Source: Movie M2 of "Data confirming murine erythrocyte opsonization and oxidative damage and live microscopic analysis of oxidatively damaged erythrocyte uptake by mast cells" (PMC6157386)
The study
The authors incubate cultured mast cells (rat line RBL-2H3), resting or activated, with mouse erythrocytes that are either normal or oxidatively damaged with tert-butyl hydroperoxide, and film how the cells interact.

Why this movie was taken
It is the condition with activated mast cells and normal, untreated erythrocytes. Mast cells on glass were sensitised with anti-DNP IgE and activated by FcεRI crosslinking with DNP-BSA as the erythrocytes were added (1 mast cell to 250 erythrocytes), at 37 °C. Green is CFSE, a dye labelling the erythrocytes; mast cells are unlabelled, seen in the grey image (apparently transmitted light). One panel, spinning disk confocal, 100× magnification. Stated timing: every 5 s for up to 60 min; the file's frame count does not match this exactly, so time per frame is unsure. No clock or scale bar is visible in the frames supplied.

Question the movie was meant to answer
How do activated mast cells and normal erythrocytes behave and interact over time, and does either change in shape or position?

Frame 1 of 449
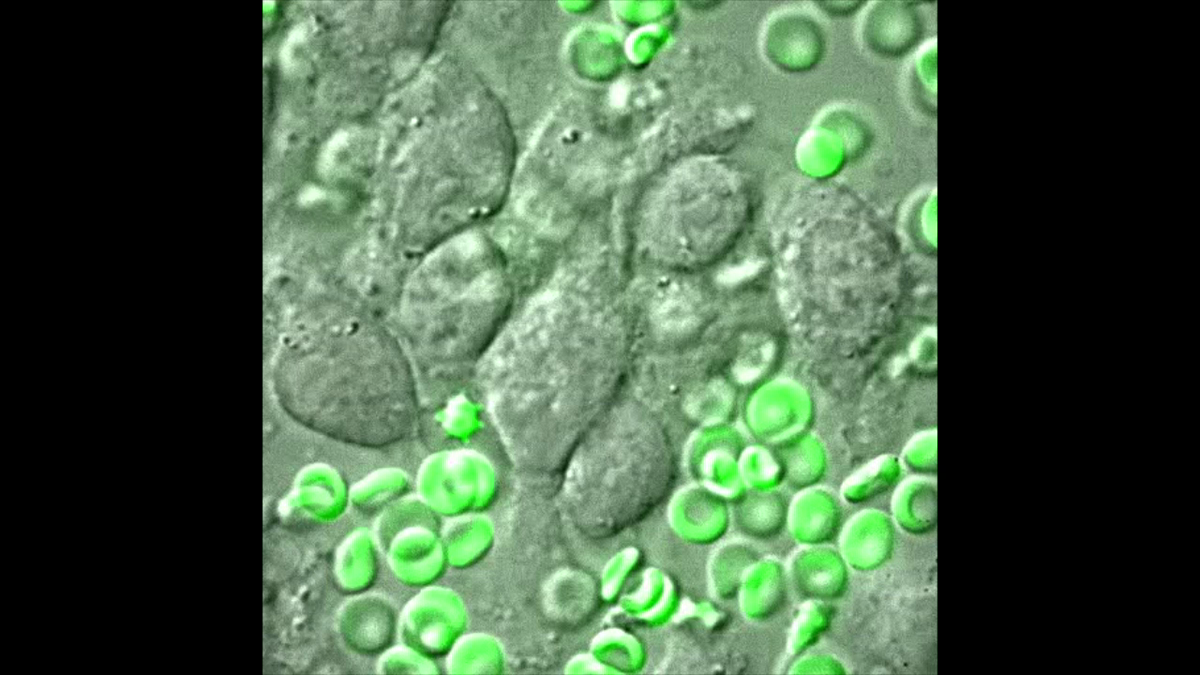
RBL-2H3 mast cells sit on the glass carrying anti-DNP IgE in their FcεRI receptors, and DNP-BSA has just been added to crosslink them. In mast cells generally, crosslinking triggers Lyn and Syk signalling, calcium entry, granule exocytosis, and actin remodelling that ruffles and flattens the cell. Mouse erythrocytes have no nucleus and no motility machinery of their own; a spectrin-actin skeleton under the membrane keeps them as deformable biconcave discs, which move by settling, flow or being pushed. The experiment asks whether activated mast cells bind, displace or deform healthy erythrocytes, or leave them alone.

At this point the mast cells are attached, rounded to elongated and closely packed, several still smooth-edged; one extends a rough, ruffle-like process, which could be early activation or ordinary spreading. The CFSE-labelled erythrocytes have mostly settled in the spaces between and beside them, overlapping one another. Several more lie on top of the mast cells as blurred, refractile discs or slabs with almost no CFSE signal, because they sit above the optical section. Most in-focus cells keep their dimpled disc shape, so their membranes look largely healthy. One spiky cell is an echinocyte, and a few others are distorted, probably from handling or contact with glass. One strongly labelled cell between the upper erythrocytes shows no dimple and may already be rounded up. Contact alone does not yet show adhesion.

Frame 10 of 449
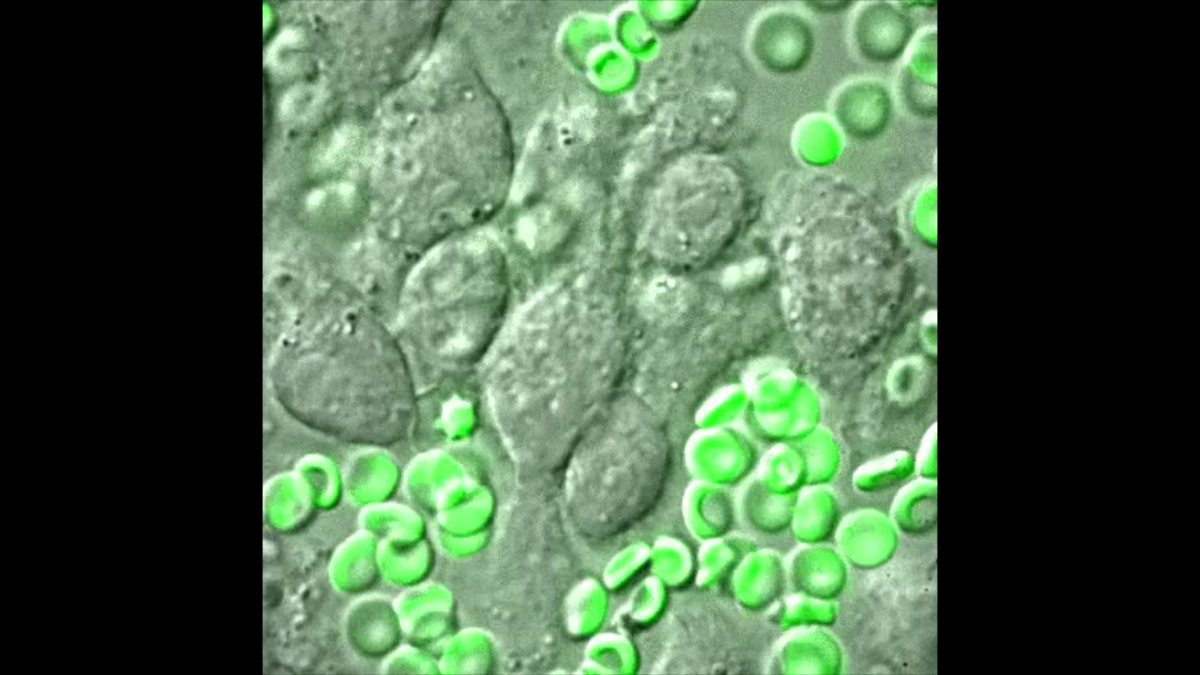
The erythrocytes are being moved passively, while the mast cells hold their places. Discs in the gaps tilt between face-on and edge-on, slide over one another and settle closer together; some that were faint and above focus now lie in the focal plane with strong CFSE signal, so that brightening reflects position rather than dye uptake. Neighbours move in different directions, which fits settling, Brownian flicker and weak local flow better than attraction to mast cells. Most keep smooth, dimpled outlines, and their changing profiles are mainly rotation.

The mast cell bodies barely shift, but the rough process beside the rounded cell changes from a finger-like extension to a broader, irregular ruffled patch. This is probably actin-driven membrane remodelling, as expected after FcεRI crosslinking, though resting RBL cells can ruffle too.

The echinocyte stays beside its mast cell while other erythrocytes tumble, and a thin strand now appears to run toward it. That hints at tethering, but sticking to the glass would look the same.

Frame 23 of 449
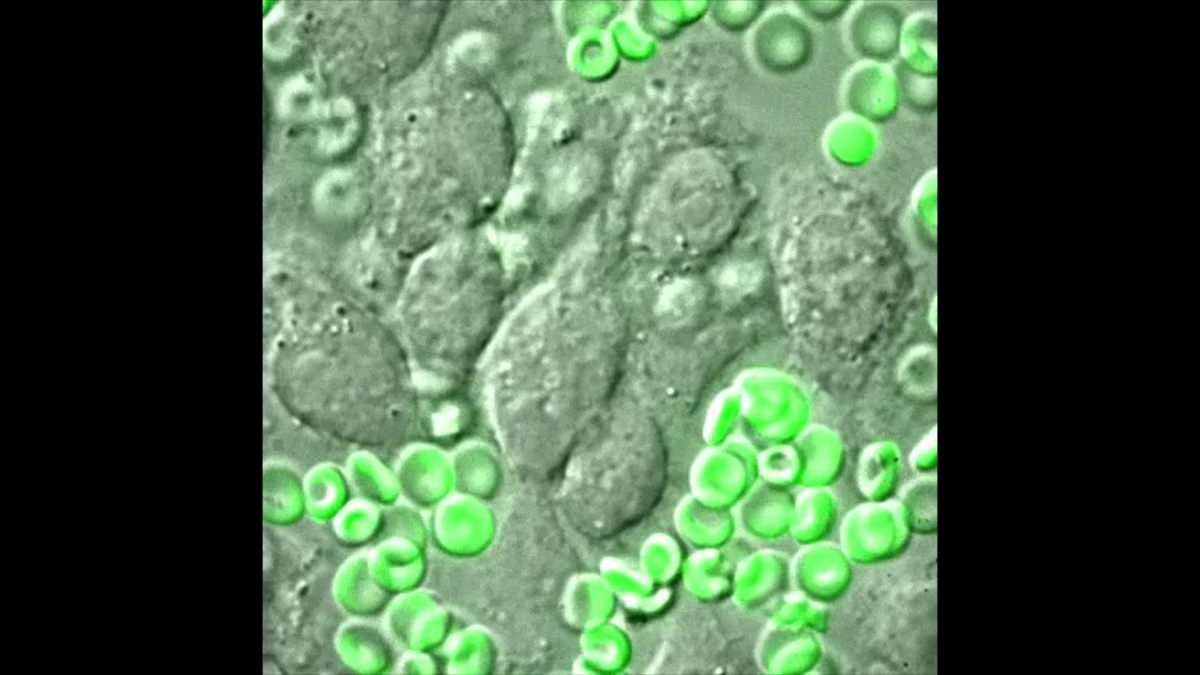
The mast cells are now remodelling their surfaces while their bodies stay anchored. The small rounded cell near the echinocyte loses the ridges across its upper surface and puts out a refractile fold from its lower edge, where the thin strand had been. The ruffled cell keeps reshaping its patch and gains small points along its rounded margin. This is probably actin-driven ruffling, consistent with FcεRI activation, but not proof of degranulation.

The fold now lies against the echinocyte, which strengthens the case for contact. The echinocyte looks blockier and paler in CFSE, but it may have turned or left the focal plane, so neither pulling nor dye loss is established.

Other erythrocytes still tilt and slide passively, and most keep smooth discs or cups; the few knobbly ones were already distorted. Blurred erythrocytes, probably above the mast cells, turn without leaving, so they may be resting there rather than firmly bound.

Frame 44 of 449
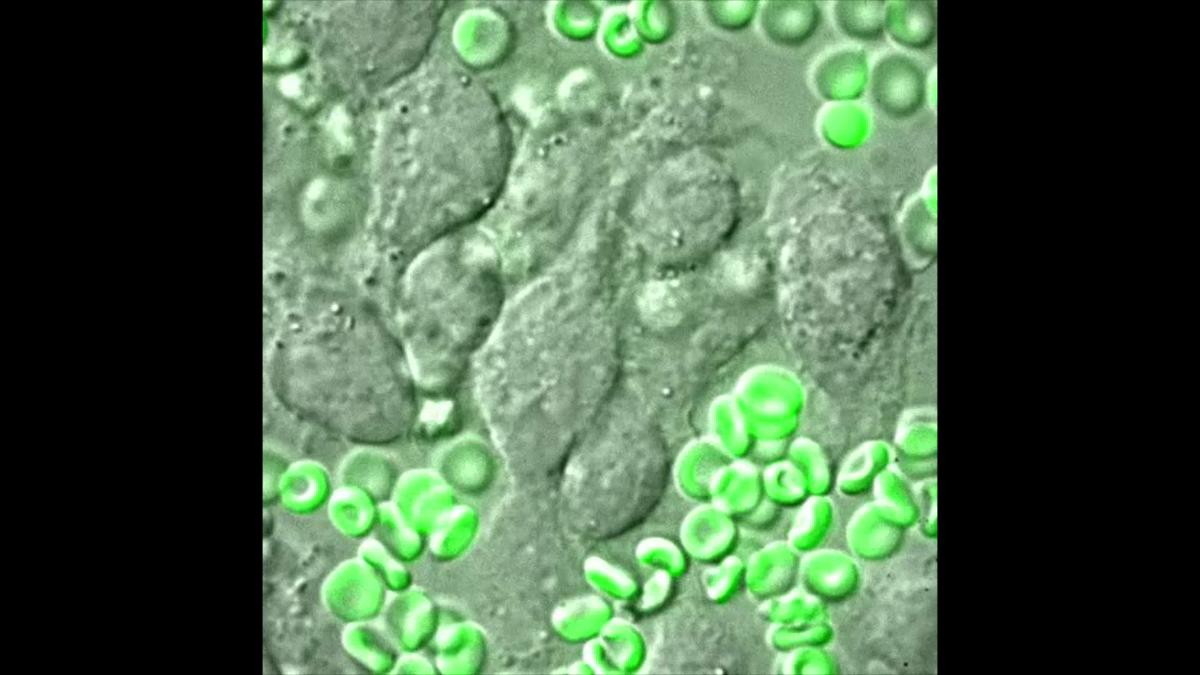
The mast cells keep remodelling their surfaces without travelling. The small rounded cell draws out downward: the narrow fold at its lower edge broadens into a blunt, tapered extension continuous with the body, and its tip stays against the echinocyte. The echinocyte keeps its place while free erythrocytes shuffle, so contact looks sustained, but it is neither visibly pulled in nor engulfed, and adhesion to the glass remains possible. The ruffled cell loses the points along its margin, and its patch looks flatter by the end, so these structures turn over, as expected of actin-driven ruffles. A thin mast cell edge becomes clearer beside the large erythrocyte cluster, probably a spreading lamella.

Within that cluster, discs tilt, slide and overlap in different directions, and most remain smooth. One erythrocyte beside the large upper mast cell comes into focus early and stays, consistent with settling. Contact with activated mast cells is therefore not causing widespread erythrocyte damage so far.

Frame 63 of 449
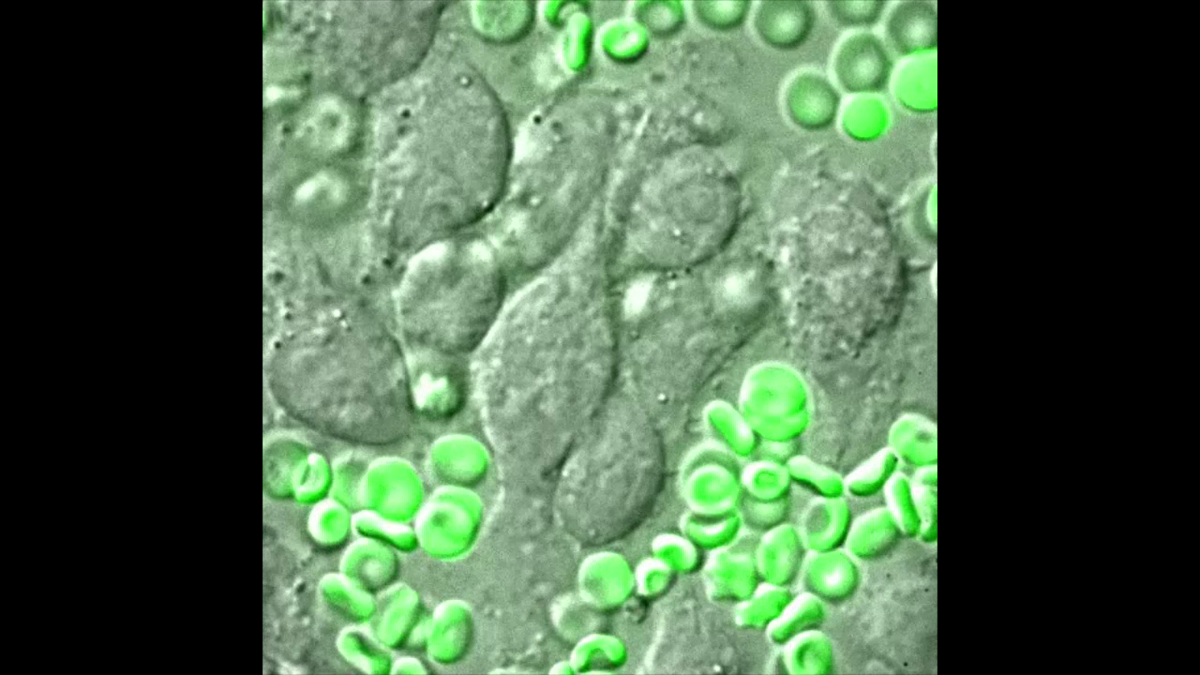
The small rounded mast cell pulls its extension back and rounds up, but stays engaged with the echinocyte. Its tapered process shortens, a refractile lobe folds over the near side of the echinocyte, and by the end the spiky cell sits under a hazy, dome-shaped rim below the rounded body. This is probably actin-driven protrusion and retraction, leaving a membrane cap at the contact. The rim could be a partial cup, but a lobe lying above the echinocyte would look the same, so engulfment is not shown. The echinocyte's CFSE signal rises and then pales without the cell being dragged away, fitting tilt or cover rather than dye loss.

Healthy erythrocytes remain free. One slides off the mast cell below the ruffled group at the upper edge and sharpens into focus, exposing more of that cell's outline, so at least some overlying erythrocytes were only resting there. Another settles beside the elongated mast cell. A second knobbly erythrocyte becomes clear in the large cluster, either newly crenated or simply turned into view; most remain smooth.

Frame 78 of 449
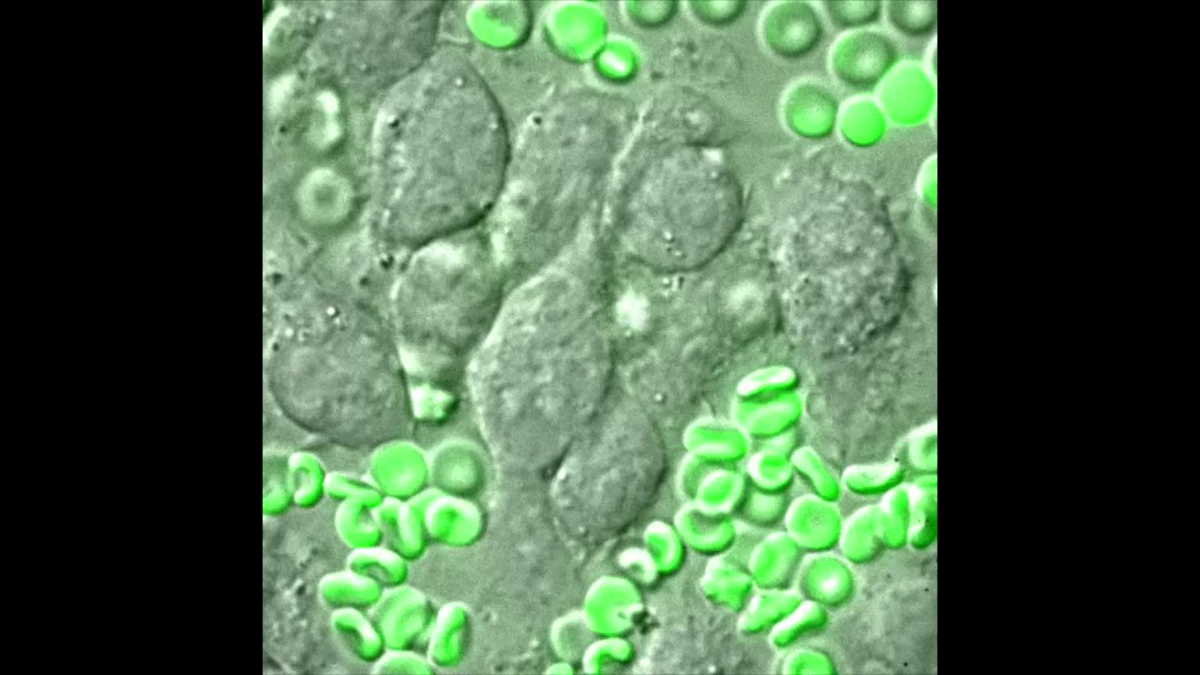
The small rounded mast cell pushes its process out again and uncovers the echinocyte rather than engulfing it. The hazy rim slides back, and the spiky cell emerges as a crisp star at the tip of a broad, refractile process, still holding CFSE. This supports the earlier reading that its paling was tilt or cover, and argues against a closed phagocytic cup. It moves outward by roughly a quarter of an erythrocyte width as the process lengthens, then shifts slightly back. That fits attachment to the mast cell better than firm sticking to glass, though simple pushing is possible. The repeated extension and retraction is probably driven by actin.

The ruffled mast cell's rough patch smooths into a rounded lobe, while the other bodies stay anchored.

Normal erythrocytes still tilt and regroup: two in the large cluster turn edge-on into a short stack, probably loose disc-to-disc contact. That cluster's knobbly cell stays knobbly, so it is genuinely crenated, but most neighbours remain smooth despite activated mast cells nearby.

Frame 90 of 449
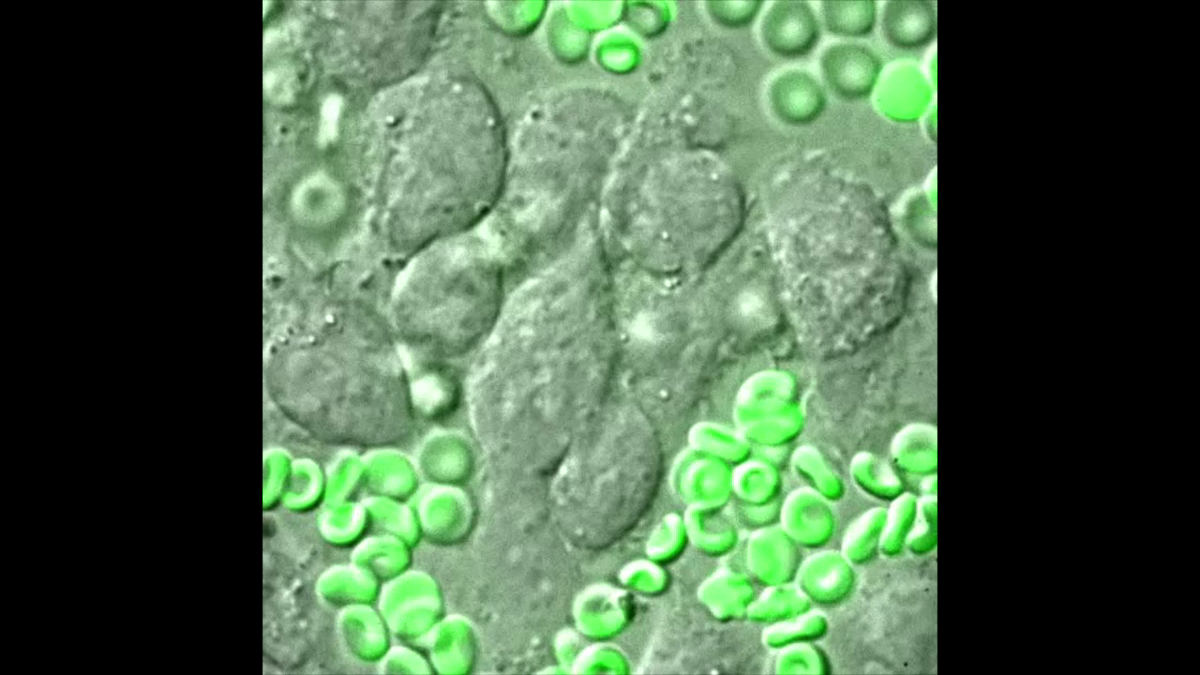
One erythrocyte lyses at the very start of this stretch. It belongs to the upper group, away from any visible mast cell body, and has been a compact, evenly bright cell without a dimple, so it had probably already become a sphere. Between one frame and the next it loses its CFSE signal, leaving a thin circular ghost that fades within a few frames while its larger, also undimpled neighbour stays bright. In other work, erythrocytes likewise round up to a critical volume, then lose haemoglobin and refractility within seconds and become ghosts (PMC10097772). Light, handling and a secreted factor remain possible causes.

The small rounded mast cell draws its process back in while the echinocyte stays where it was. Its broad base narrows to a thin refractile strand and the body rounds up, probably through actomyosin contraction that leaves a membrane tether. Because the echinocyte barely follows, my earlier preference for attachment to the mast cell over sticking to glass weakens; it may be held by both.

The echinocyte loses its star outline about midway and becomes a small, pale, rounded body. Tilting, rising out of focus or being covered by mast cell membrane would all look like this, so neither lysis nor uptake is shown. Other normal erythrocytes keep tilting and regrouping; a neighbour of the crenated cell now also looks knobbly, but most stay smooth.

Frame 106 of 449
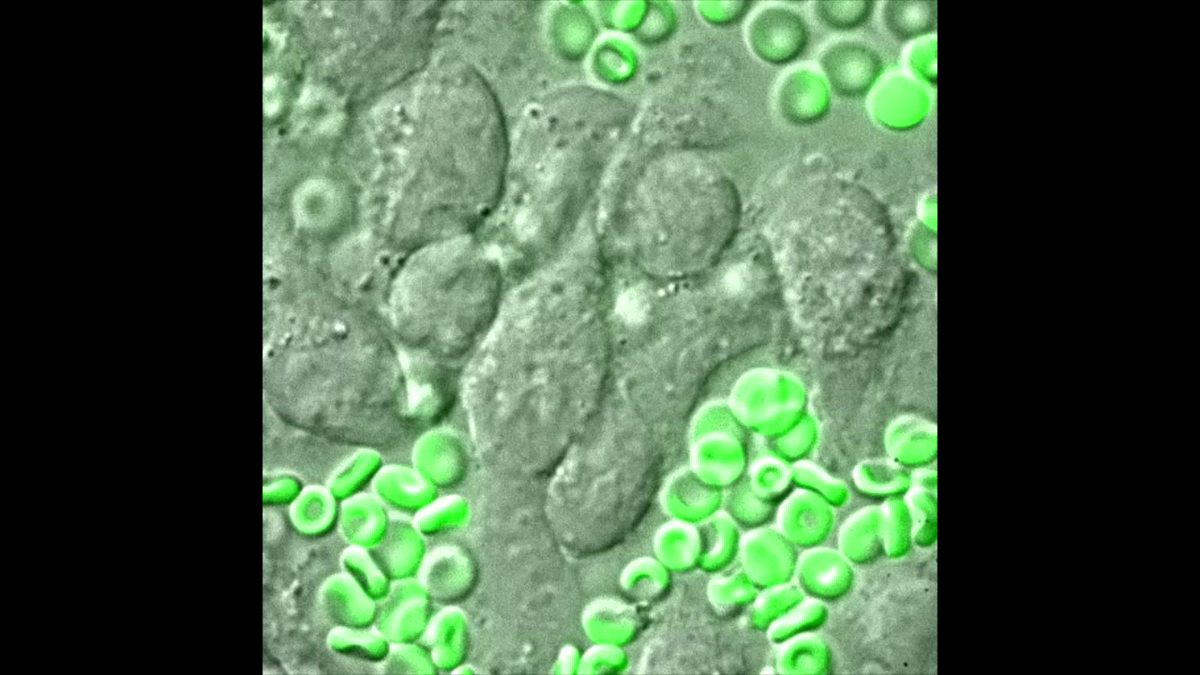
The mast cells keep reworking their surfaces in place. The small rounded cell stays joined to its echinocyte as the refractile strand between them flares, thins and finally thickens again. The echinocyte shifts slightly and looks angular rather than round by the end, so my suggestion of a sphero-echinocyte weakens; tilt or partial cover fits better, and uptake is still not shown. The large upper mast cell turns rough and bumpy along one flank and regains its pointed top, while the ruffled cell's bumps flatten. A curved mast cell edge also becomes clear against the large erythrocyte cluster, probably a thin lamella. Actin turnover would explain all of these, but none proves degranulation.

In the cluster below the echinocyte, two overlapping erythrocytes slide apart, revealing a pale, dimpled disc beside a bright one. The pale cell was probably weakly labelled or higher in focus; sudden CFSE loss is unlikely, because the bright partner is accounted for separately. Most normal erythrocytes remain smooth and free to tilt.

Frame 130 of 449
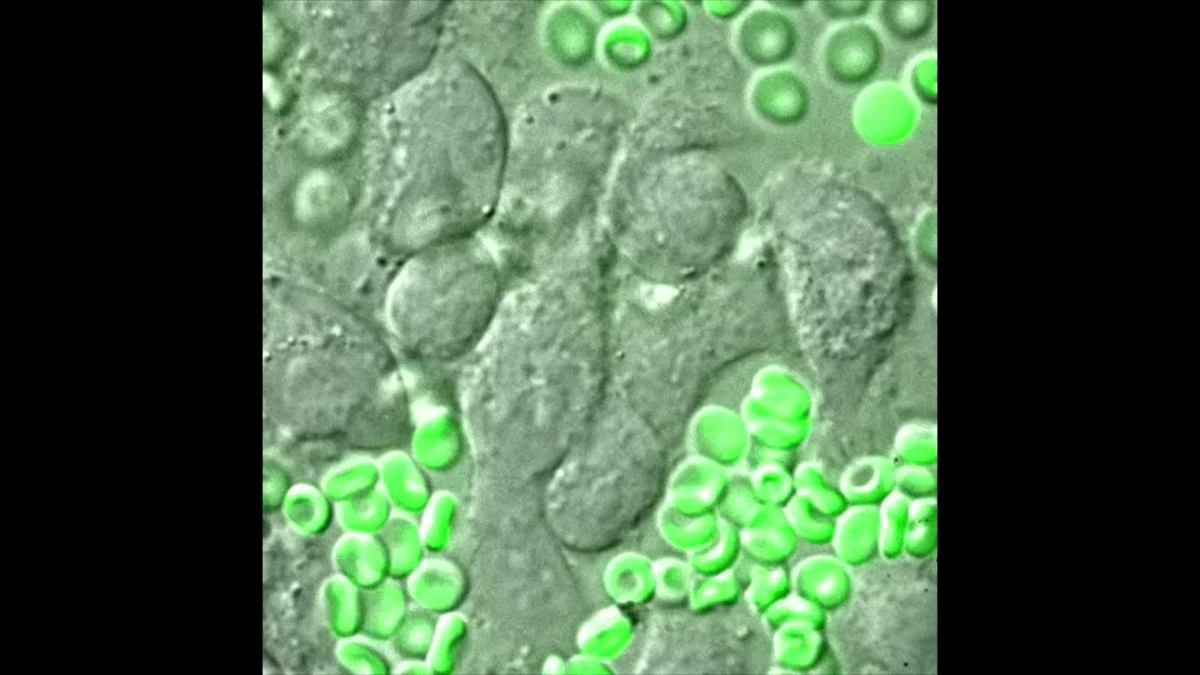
The small rounded mast cell's contact site now involves a second erythrocyte. Its refractile process pushes outward with a pale, angular body at its tip, while the smooth erythrocyte at the top of the cluster below shifts toward it by about a third of its width. They meet about midway and stay together, with pale material overlapping the bright cell's near edge. Probably actin-driven extension plus passive drift brought them together; whether the erythrocyte adheres or merely lies underneath is unclear. It remains smooth and bright, so no uptake is shown. The pale body follows on from the echinocyte without a break, so it is probably that cell, lifted out of the optical section and therefore weak in CFSE.

The elongated mast cell is spreading. Its thin, sheet-like lower part gains a distinct margin on the side facing the erythrocytes, as expected of an advancing lamella, while its thicker body stays in place.

In the large cluster, the uppermost discs rotate into a narrower stack, opening a gap beside the mast cell's curved edge. The crenated cell and its neighbour both look angular even as they turn, supporting real crenation in a second cell. Most others stay smooth, so crenation remains local and its cause is unproven.

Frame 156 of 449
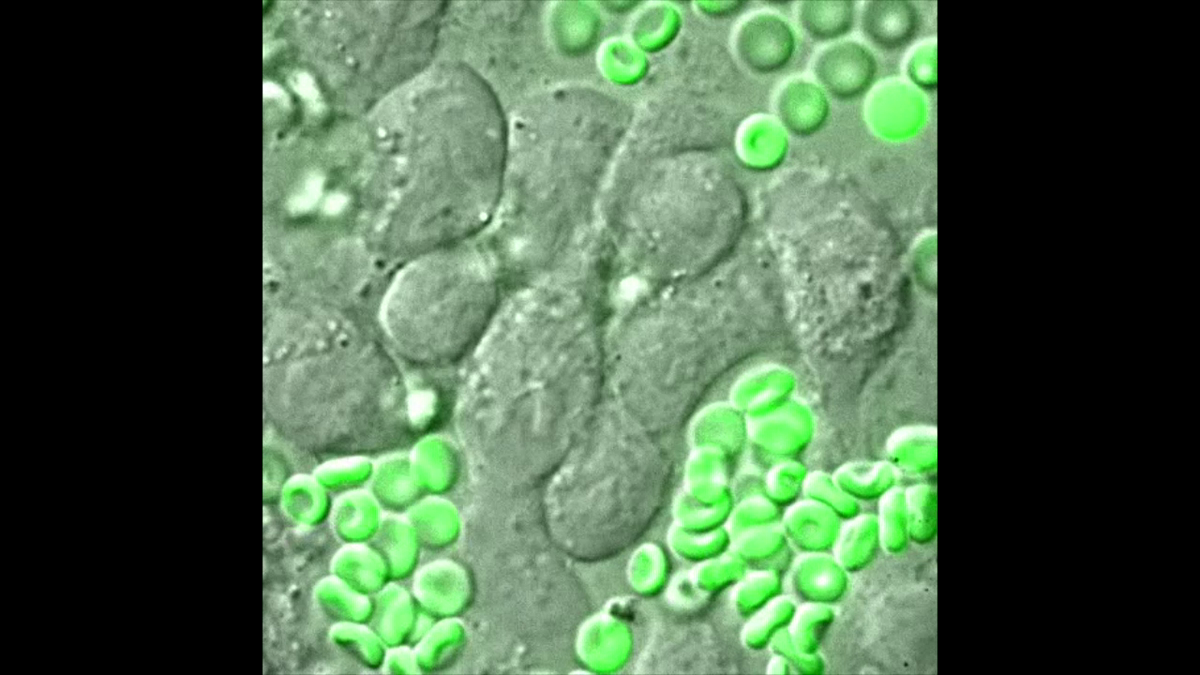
The erythrocyte that met the small rounded mast cell's process now leaves it intact, so that contact was brief and weak. It stays against the refractile tip at first, then turns edge-on, slides off and rejoins the cluster below, smooth and still bright with CFSE. This argues against firm adhesion or uptake. The mast cell meanwhile draws the process back to a thin strand ending in a compact, refractile knob, probably by actomyosin contraction. About midway the knob has a lumpy, star-like outline, so it is most likely the echinocyte itself, held above the optical section, which would explain its weak CFSE. Mast cell membrane may still cover part of it.

A blurred, refractile object between the central rounded mast cell and its rough-surfaced neighbour moves out and resolves into a sharp, dimpled erythrocyte beside them. It slid off their upper surfaces and settled, gaining CFSE signal as it came into focus. This shows directly that an erythrocyte perched on mast cells can look like a bright, unlabelled fold. Another mast cell contact thus ends without visible damage.

The large cluster keeps turning; its angular cells end with smoother profiles, making crenation of the second one less certain. The mast cell bodies remain anchored.

